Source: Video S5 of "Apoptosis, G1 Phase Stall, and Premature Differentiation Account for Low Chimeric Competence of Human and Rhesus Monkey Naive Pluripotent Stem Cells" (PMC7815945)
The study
The authors inject mouse, human or rhesus monkey pluripotent stem cells into rabbit and cynomolgus monkey embryos and test how the cells behave in the host.

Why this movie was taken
To follow injected rhesus cells live. Ten LyonES-tGFP-(S3) cells, a rhesus embryonic stem cell line cultured with the E-NHSM primed-to-naive protocol, were injected into a rabbit embryo at the morula stage (E2). The embryo was then kept in culture and followed by two-photon microscopy for 48–72 h. The rhesus cells carry a tauGFP transgene under the ubiquitous CAG promoter (green). Rabbit embryos are also noted to be autofluorescent. The grey channel is not explained. Single panel; no clock or scale bar is visible in the two frames checked, and the frame interval is not given. In the last frame, image data fill only a strip at the bottom; the rest is black.

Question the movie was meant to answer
What happens to the injected rhesus cells, in number and position, while the host embryo is in culture?

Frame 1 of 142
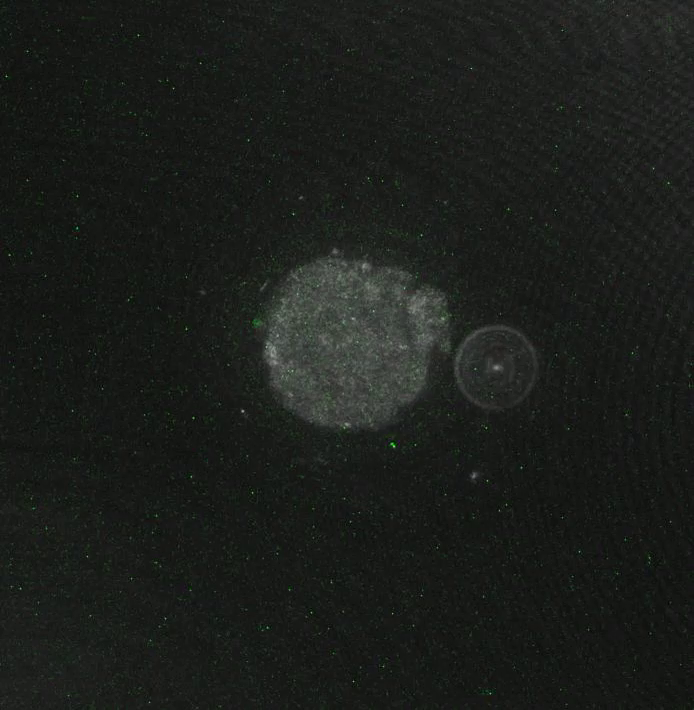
A rabbit morula at E2 is a compact ball of blastomeres inside a zona pellucida and, in this species, a mucin coat. Normally its outer cells seal with tight junctions, become trophectoderm and pump sodium inward; water follows and opens the blastocoel, while inner cells form the inner cell mass. Ten rhesus embryonic stem cells have been placed in this setting. To contribute, they must adhere to host cells, survive, keep dividing and end up in the inner cell mass. Their tauGFP binds microtubules and so marks the cell body; with the CAG promoter usually active in all cell types, losing the signal would suggest death or departure, though silencing or a move out of focus could also remove it.

The host is still before cavitation: a solid, roughly round, grainy mass with no cavity, and a smaller lobe at one side that may be loosely attached blastomeres or extruded cells. Ten GFP cells cannot be counted. The best candidates are a small faint spot against the embryo's edge and a brighter speck just outside it; most other specks are scattered over the empty medium too, so they are detector noise. In the authors' companion films with the same cell line (Videos S2 to S4), bright GFP cell groups are obvious at the morula from the first frame. Here the rhesus cells may therefore be out of plane or unusually dim, or may already have been lost at or soon after injection.

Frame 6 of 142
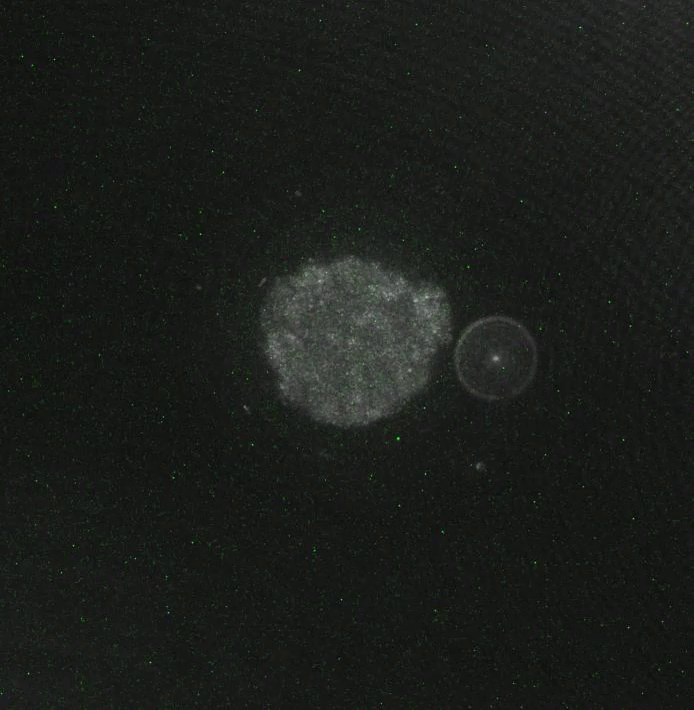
The host embryo remains a morula: it is still a solid mass of much the same size, so no fluid has yet collected in a visible blastocoel. The side lobe now runs more smoothly into the main mass, and the dark cleft seen at the start is no longer clear. Its blastomeres may be flattening against their neighbours through E-cadherin contacts, as in compaction, but the cleft varied from frame to frame, so a slight rotation or focus change could explain this equally well.

The rhesus cells show no sign of expansion. The faint GFP spot at the embryo's edge weakened within a frame or two and has not returned; that cell or fragment may have died, or it may have left the focal plane. The speck outside the embryo persists and shifts together with nearby debris, so it is a real object, but it is far smaller than an intact cell and is more likely a fragment than the live cell suggested earlier. No GFP-positive cell can be identified inside the host.

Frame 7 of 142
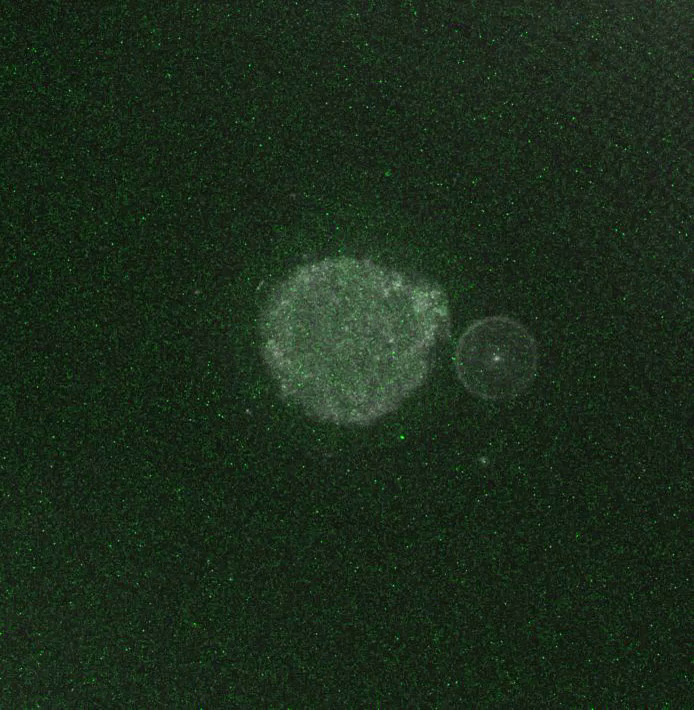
The host embryo is still an uncavitated morula: the mass remains solid and about the same size, with no sign of fluid collecting between its cells. Its main body looks a little rounder and smoother, as blastomeres flattening against each other would produce, but the side lobe again stands out as a separate bulge. This weakens the earlier suggestion that the lobe was being drawn in by compaction; a small rotation or focus change is more likely.

The rhesus cells have not suddenly gained GFP. The signal rises over the empty medium as well as the embryo, so detection or display became more sensitive, and the embryo's diffuse glow probably includes rabbit autofluorescence. Even so, no discrete cell-sized GFP body emerges inside the host. A faint patch at the lobe's outer edge could be a dim rhesus cell, but autofluorescent host material fits equally well. The speck outside persists, still too small for an intact cell.

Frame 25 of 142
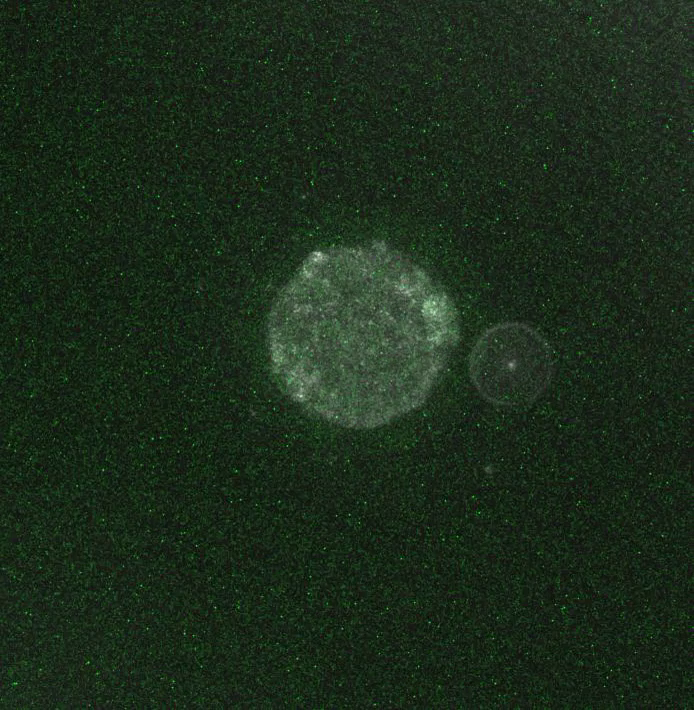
The host remains an uncavitated morula while its surface cells rearrange. The side lobe flattens into the outline step by step, losing more than half of its height by frame 25. This partly revives the compaction reading, with blastomeres spreading over their neighbours, although slow rotation still fits. A second small bulge stands out elsewhere on the margin around frames 9 to 14, then subsides to a bright patch in the outline; it may have been a rounded or dividing blastomere, or a cell being drawn in by the same spreading. The mass is about 6% wider than at frame 7, but no dark, fluid-filled space has opened, so this is not evidence of blastocoel formation.

The lobe now holds a sharper, cell-sized patch in the GFP channel that persists in place, making it the best candidate for surviving rhesus cells at the host's edge. However, it is brighter in the grey channel than in the GFP channel, as are other marginal patches, whereas rhesus cells of this line in a companion film (Video S3) stand out mainly in GFP. Autofluorescent or dying host cells therefore fit at least as well. The patch does not spread inward or multiply. The GFP speck outside fades from view late in the interval, as a degrading or drifting fragment would.

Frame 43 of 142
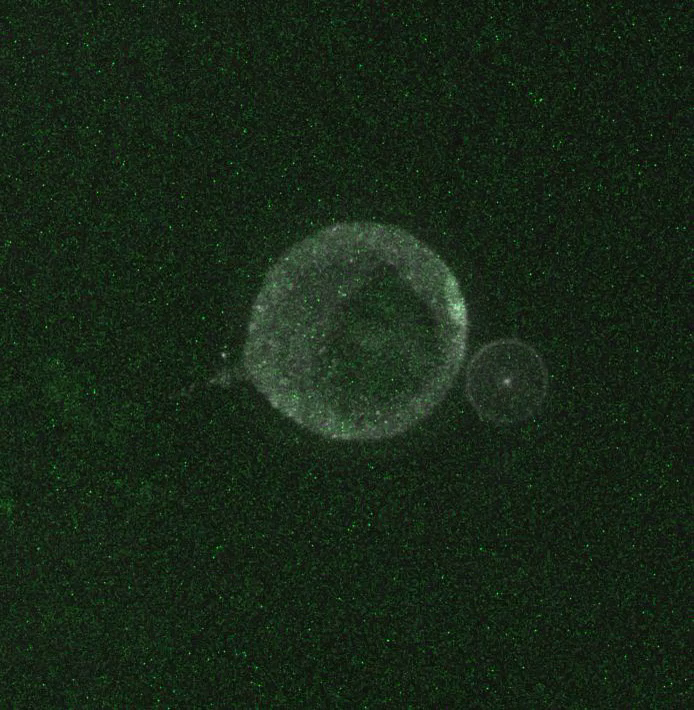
The host has begun to cavitate and is becoming a blastocyst. Its outline swells by more than a third in diameter from frame 25 to frame 38, fastest after frame 31, as the interior dims and a brighter rim appears; by frame 43 a dark, off-centre cavity is clear. Outer cells have probably sealed and are pumping sodium inward, with water following. The side lobe and the second bulge smooth into the rim, as cells drawn into a stretching epithelium would.

Growth is not steady. Between frames 38 and 39 the embryo loses about 12% of its diameter, reaching about 15% by frame 41, and in that same frame a tongue of granular material appears outside it, joined to its surface by a narrow neck. Shrinkage and extrusion starting together point to a breach of the embryo's coat, with fluid and some cells or debris forced out, perhaps at the injection site. The embryo is slowly refilling by frame 43, when only a small tail of the material is still in view. The thicker side could hold the inner cell mass, or just be an oblique section. The extruded material carries little GFP-channel signal.

The GFP-channel patch persists without multiplying and is now flattened at the outer margin, facing the cavity's thinner side; whether it lies inside or outside the wall cannot be told here. If rhesus, these cells are at the periphery; autofluorescent host cells remain possible. No GFP-positive cluster appears within the thicker side.

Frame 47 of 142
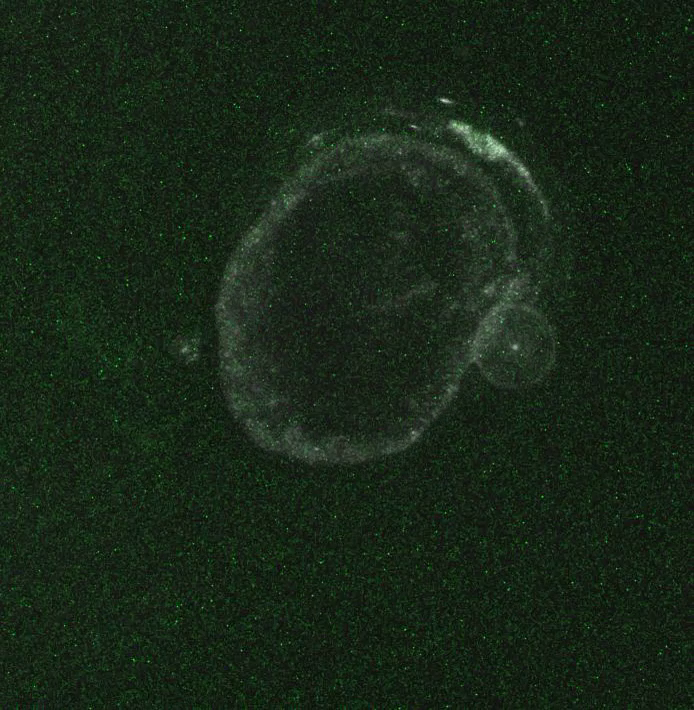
The host blastocyst is hatching. It first pushes a lobe out beside the debris seen at frame 43, then a waist separates this lobe from the part still held in the coat, and by frame 47 most of the embryo has passed through. Cavity pressure probably drives it through a weak spot, perhaps the breach that leaked earlier or the injection hole. Released from confinement, the embryo nearly doubles its sectional area, and its rim thins and dims as the trophectoderm stretches around a larger cavity.

The GFP-channel patch does not travel with the embryo. It stays on a faint arc, probably the zona, while the embryo's wall pulls away, so it lay outside the host epithelium. If rhesus, these cells were excluded. However, a very similar patch forms on the coat of a companion embryo (Video S3) while much brighter rhesus cells lie elsewhere, so extruded or dying host cells, or the autofluorescent coat itself, fit as well; here too the patch is brighter in grey than in GFP. A faint GFP-channel haze without any grey counterpart lies in the medium on the exit side. It could be out-of-focus rhesus cells lost through the breach, but it has no cell outline. Faint clumps inside the cavity may be inner cells or folded wall, but none is clearly GFP-positive.

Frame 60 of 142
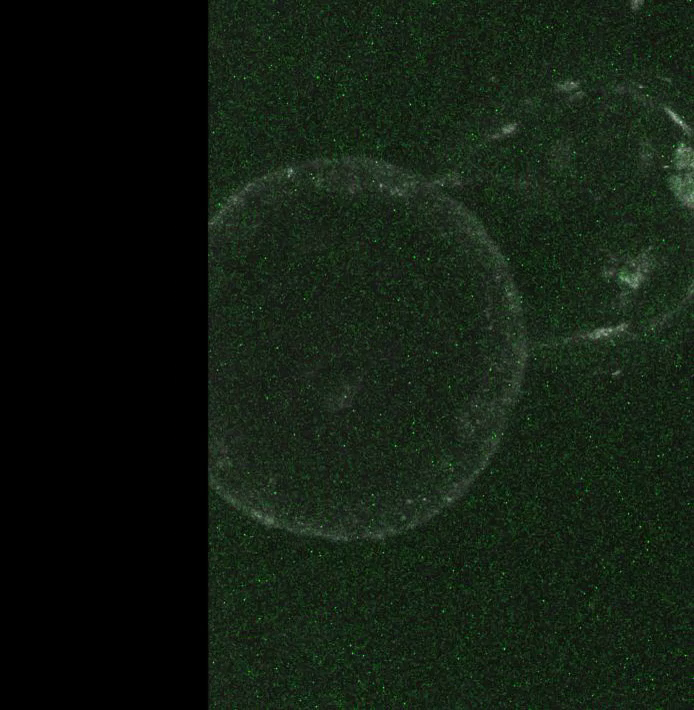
The host blastocyst finishes leaving its coat and keeps expanding through two contractions. It first loses roughly 15% of its diameter by frame 49, refills and rounds up by frame 56, then drops by about 13% in one frame to frame 57 and refills by about a quarter to end clearly larger than at frame 47. Such collapse and re-expansion fits a trophectoderm that leaks briefly, then reseals and resumes pumping, though a focal shift could exaggerate the dips. The wall broadens at frames 49 and 57 and is a thin, even rim by frame 60, as an epithelium relaxed and then stretched around growing fluid would be. No definite inner cell mass is visible; the faint grey smudge within the cavity could be inner cells or wall seen face-on.

The emptied zona still touches the embryo and holds several cell-sized clumps. The original patch stays on its wall, and a second clump with weak GFP-channel signal emerges as the embryo withdraws. These could be excluded rhesus cells, but both are brighter in grey than in GFP, so autofluorescent, dying host cells are at least as likely; the clumps do not clearly multiply. No GFP-positive cell is distinguishable in the visible blastocyst, part of which now lies beyond the image edge.

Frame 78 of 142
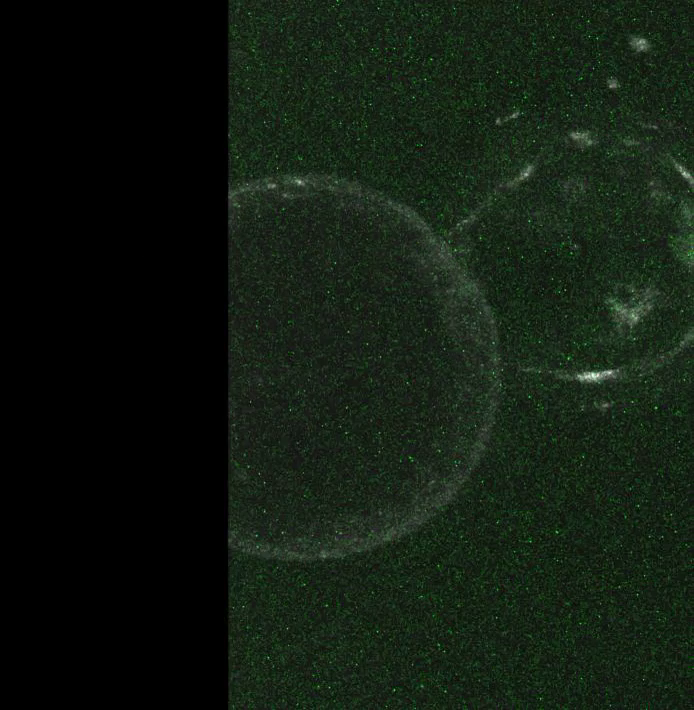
The host blastocyst keeps pumping fluid, then undergoes a large collapse. Its diameter grows by roughly a quarter to a peak around frames 69 to 72, with a smaller dip at frame 66, while the wall thins and dims. It then shrinks, and between frames 76 and 77 loses about a fifth of its diameter in one frame, leaving it nearly 30% narrower than at the peak, with a broad, bright rim as expected when a stretched trophectoderm relaxes. By frame 78 it has already regained about a tenth and is back near its frame 60 size. A transient leak through cell junctions that reseals would explain this, though a focal shift could contribute. As the embryo shrinks, its wall pulls away from one lip of the emptied zona.

A compact grey clump becomes distinct within the blastocyst's outline at frame 68, brightens, reaches the image edge by frame 75 and is lost from view after frame 77. It could be inner cell mass, or cells lying on the wall; its GFP-channel signal is weak beside its grey signal.

In the zona, the rounded patch persists while its grey signal fades and its GFP-channel signal holds, so it looks greener than the neighbouring clumps. This leans toward real GFP, but a similar patch on the emptied coat in a companion film (Video S3) is also greener than its neighbours although the bright rhesus cells lie elsewhere, so excluded rhesus cells are not established. It does not enlarge or multiply. No definite GFP-positive cell is discernible in the imaged part of the host.

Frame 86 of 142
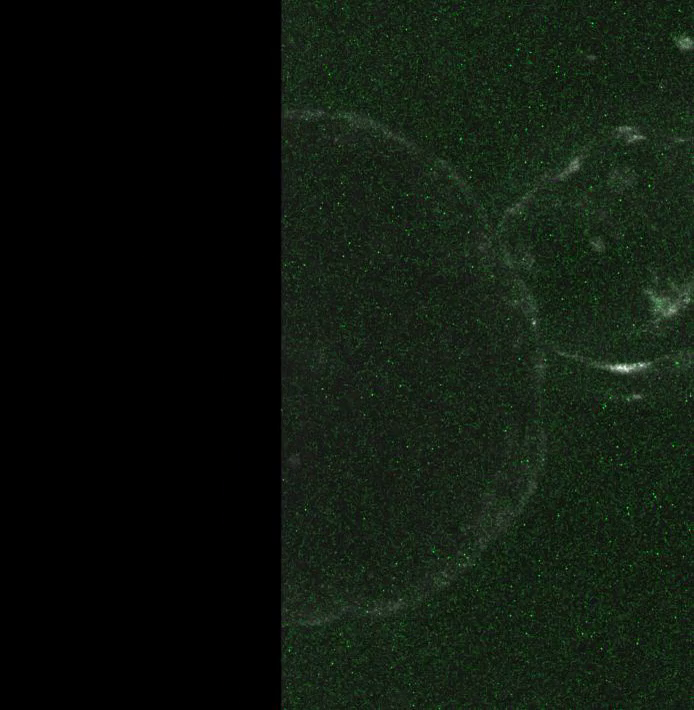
The host blastocyst refills and grows past its previous peak, so the trophectoderm has evidently resealed and resumed pumping. Its diameter rises by about a quarter up to frames 81-82, dips by nearly a tenth at frame 83, then recovers to end roughly a third above frame 78. If the embryo is near-spherical, that more than doubles its volume. The wall thins and dims as it stretches. During the dip, it thickens and kinks beside the lower zona lip, where a grey clump briefly stands out. A small leak or local fold there is plausible, though a focal shift could mimic it. By frame 86 the swollen wall presses into the zona opening and is notched by the upper lip.

The rounded GFP patch leaves the field as the imaged area shifts, so its loss from view says nothing about survival. The other clump in the zona keeps its weak GFP-channel signal without multiplying. No GFP-positive cell or definite inner cell mass is visible in the imaged part of the host.

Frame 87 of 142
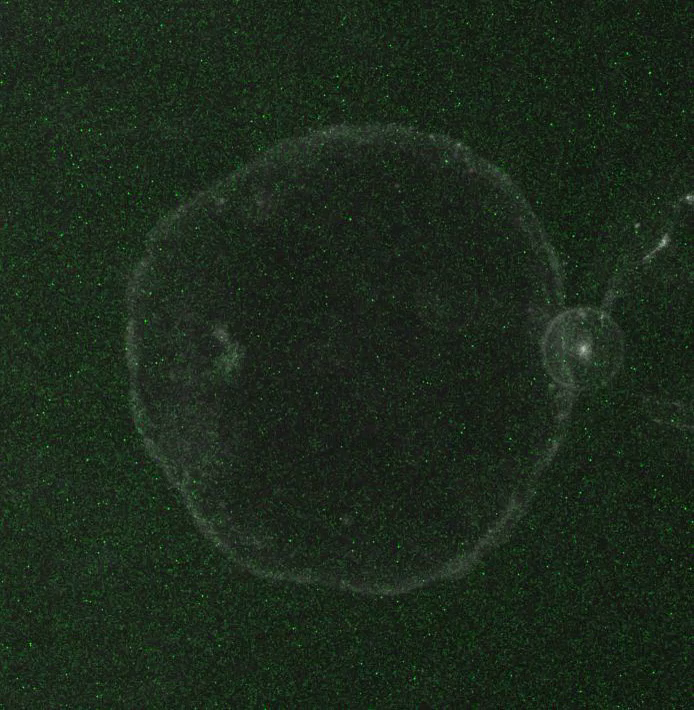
The recentred field brings the host's far side, opposite the zona, into view, and with it a GFP-channel candidate inside the blastocyst's outline. A small clump, perhaps a few cells, lies inward of the wall, with one part greener than the rest and a grey haze running toward the wall. It may be the same clump that left view on this side at frame 77, when its GFP-channel signal was weak, so its appearance is not evidence of new growth. It could be inner cell mass containing a surviving rhesus cell, or cells on the wall above or below this plane. Its GFP-channel signal exceeds that of grey clumps on the opposite wall, which favours some GFP, but it is far weaker beside its grey signal than rhesus cells in a companion film (Video S3), so autofluorescent host cells remain possible.

The host is nearly a tenth narrower than at frame 86, with a thicker, slightly undulating rim. A relaxing trophectoderm after another small leak would look like this, but the refocusing that probably came with recentring could too. The cavity remains open. The ringed sphere at the zona opening has the same size as the one seen at the start and recurs in the companion films, so it is not part of the host.

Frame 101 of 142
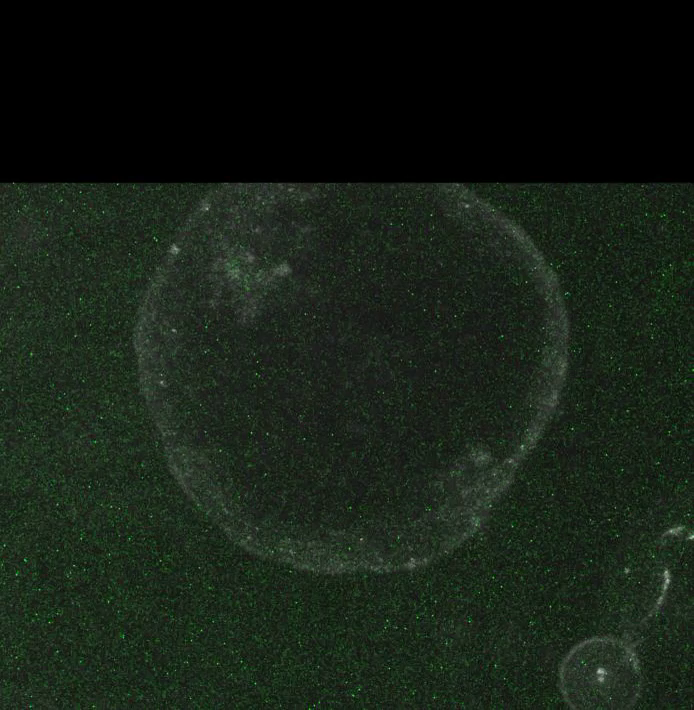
The host blastocyst keeps changing size, now within one or a few frames. It loses about a tenth of its diameter by frame 92, is nearly back at frame 93, dips again at frame 94, then drops by about a sixth between frames 98 and 99 and recovers most of that by frame 100, ending close to its frame 87 width. The wall thickens and brightens at frame 99 and thins on recovery, as a relaxing and restretching epithelium would. Sudden leaks through junctions can explain the drops, but single-frame recoveries may be too fast for pumping alone, so a turning embryo or shifted section probably contributes. The embryo also comes away from the zona; small grey clumps cling to its outer wall on that side.

The candidate inside the blastocyst persists, shifting with one sector of the wall as the embryo appears to turn, so it is probably attached. With the haze beside it, it could be inner cell mass. Its GFP-channel signal is strongest around frames 90 to 92 and clearly above that of equally grey clumps on the opposite wall, which favours a rhesus cell, though a weak one; autofluorescent host cells are not excluded. By frame 99 it is two-lobed and much brighter in grey, yet its GFP-channel signal has fallen to roughly half its peak, and at frame 101 it looks looser and dimmer. Fading or dying cells would fit, as would a focus change; none of this is evidence of division.

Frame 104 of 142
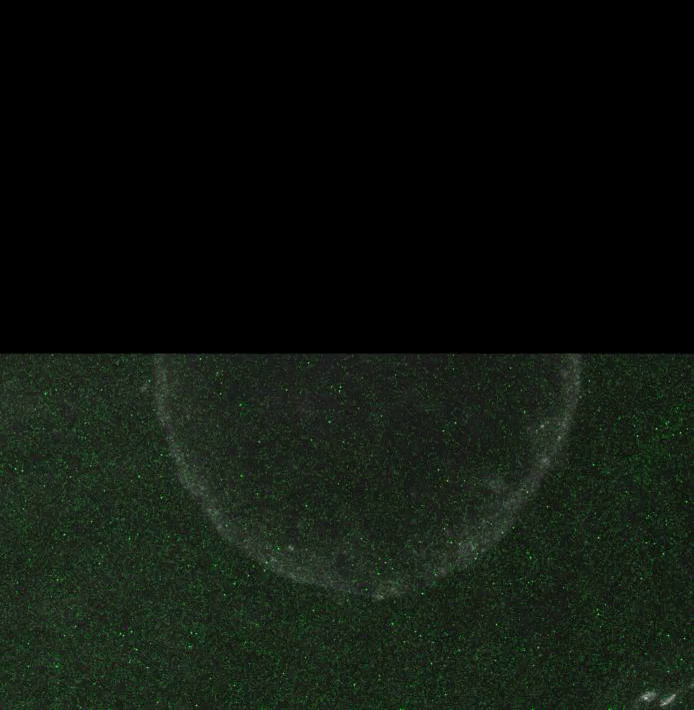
The host trophectoderm keeps cycling between filling and partial leakage. The blastocyst widens by about 7% up to frame 103, then narrows by roughly 8% in a single frame, ending close to its frame 101 width. Its wall is slightly angular near the zona side at the peak and smoother after the drop, as an epithelium relaxing when cavity pressure falls could be. A change of focal level could also contribute. The cavity stays open, so this is not a full collapse.

The GFP-channel candidate inside the host still has a faint green core at frame 102, cut by the image edge, and is gone from view at frame 103. The shifting field explains most of this, perhaps with slight rotation or refocusing, so its absence says nothing about death or silencing. Small grey clumps just inside the opposite wall persist without distinct GFP and could be host inner cells or wall seen obliquely. No rhesus cell is identifiable in the half of the embryo still imaged.

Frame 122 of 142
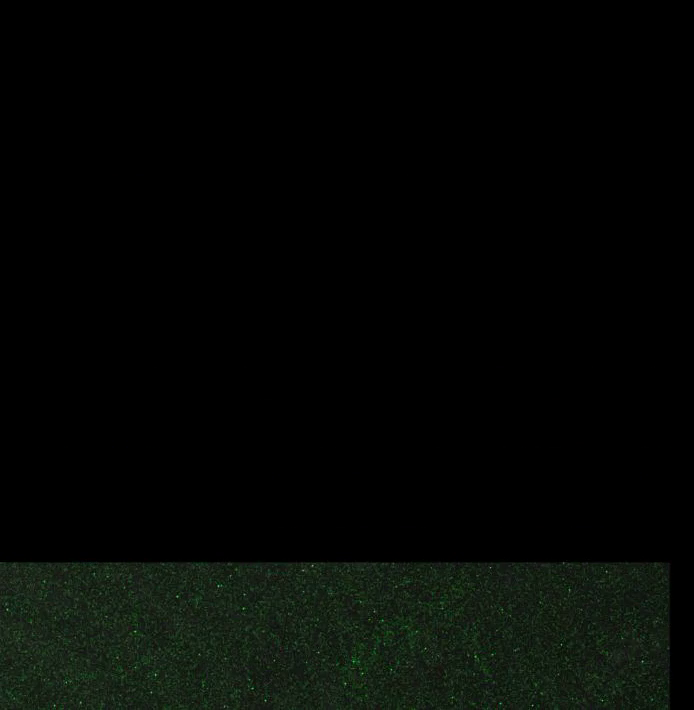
The host blastocyst stays expanded while it can still be followed, then passes almost entirely out of the imaged area. It widens again by about a tenth at frame 105 and narrows at frame 106; such single-frame swings could be leak and refill or a shift in the section. At frame 107 its wall has much the same curvature as at frame 104, with a slight flattening on one side where small grey clumps still line the wall, so the trophectoderm is holding cavity pressure. Only a sliver of wall remains at frame 110 and none is clear from 111 to 116. A smoothly curved arc with grey clumps inside it returns at frame 117 and stays in part until frame 121, which argues against permanent collapse by then; it is gone again at frame 122. Further leak-and-refill cycles could move the wall in and out of view, but drift of the embryo or field is enough to explain it.

None of the host wall that is seen carries a distinct GFP-positive cell. A diffuse GFP-channel haze enters from the side by about frame 117 and lies outside the returning wall, in the medium, still without a cell outline at frame 122. It has no grey counterpart, so an out-of-focus clump or part of the autofluorescent coat could produce it. Because the earlier candidates in the host and zona are out of view, this interval says nothing about rhesus cell survival or number.

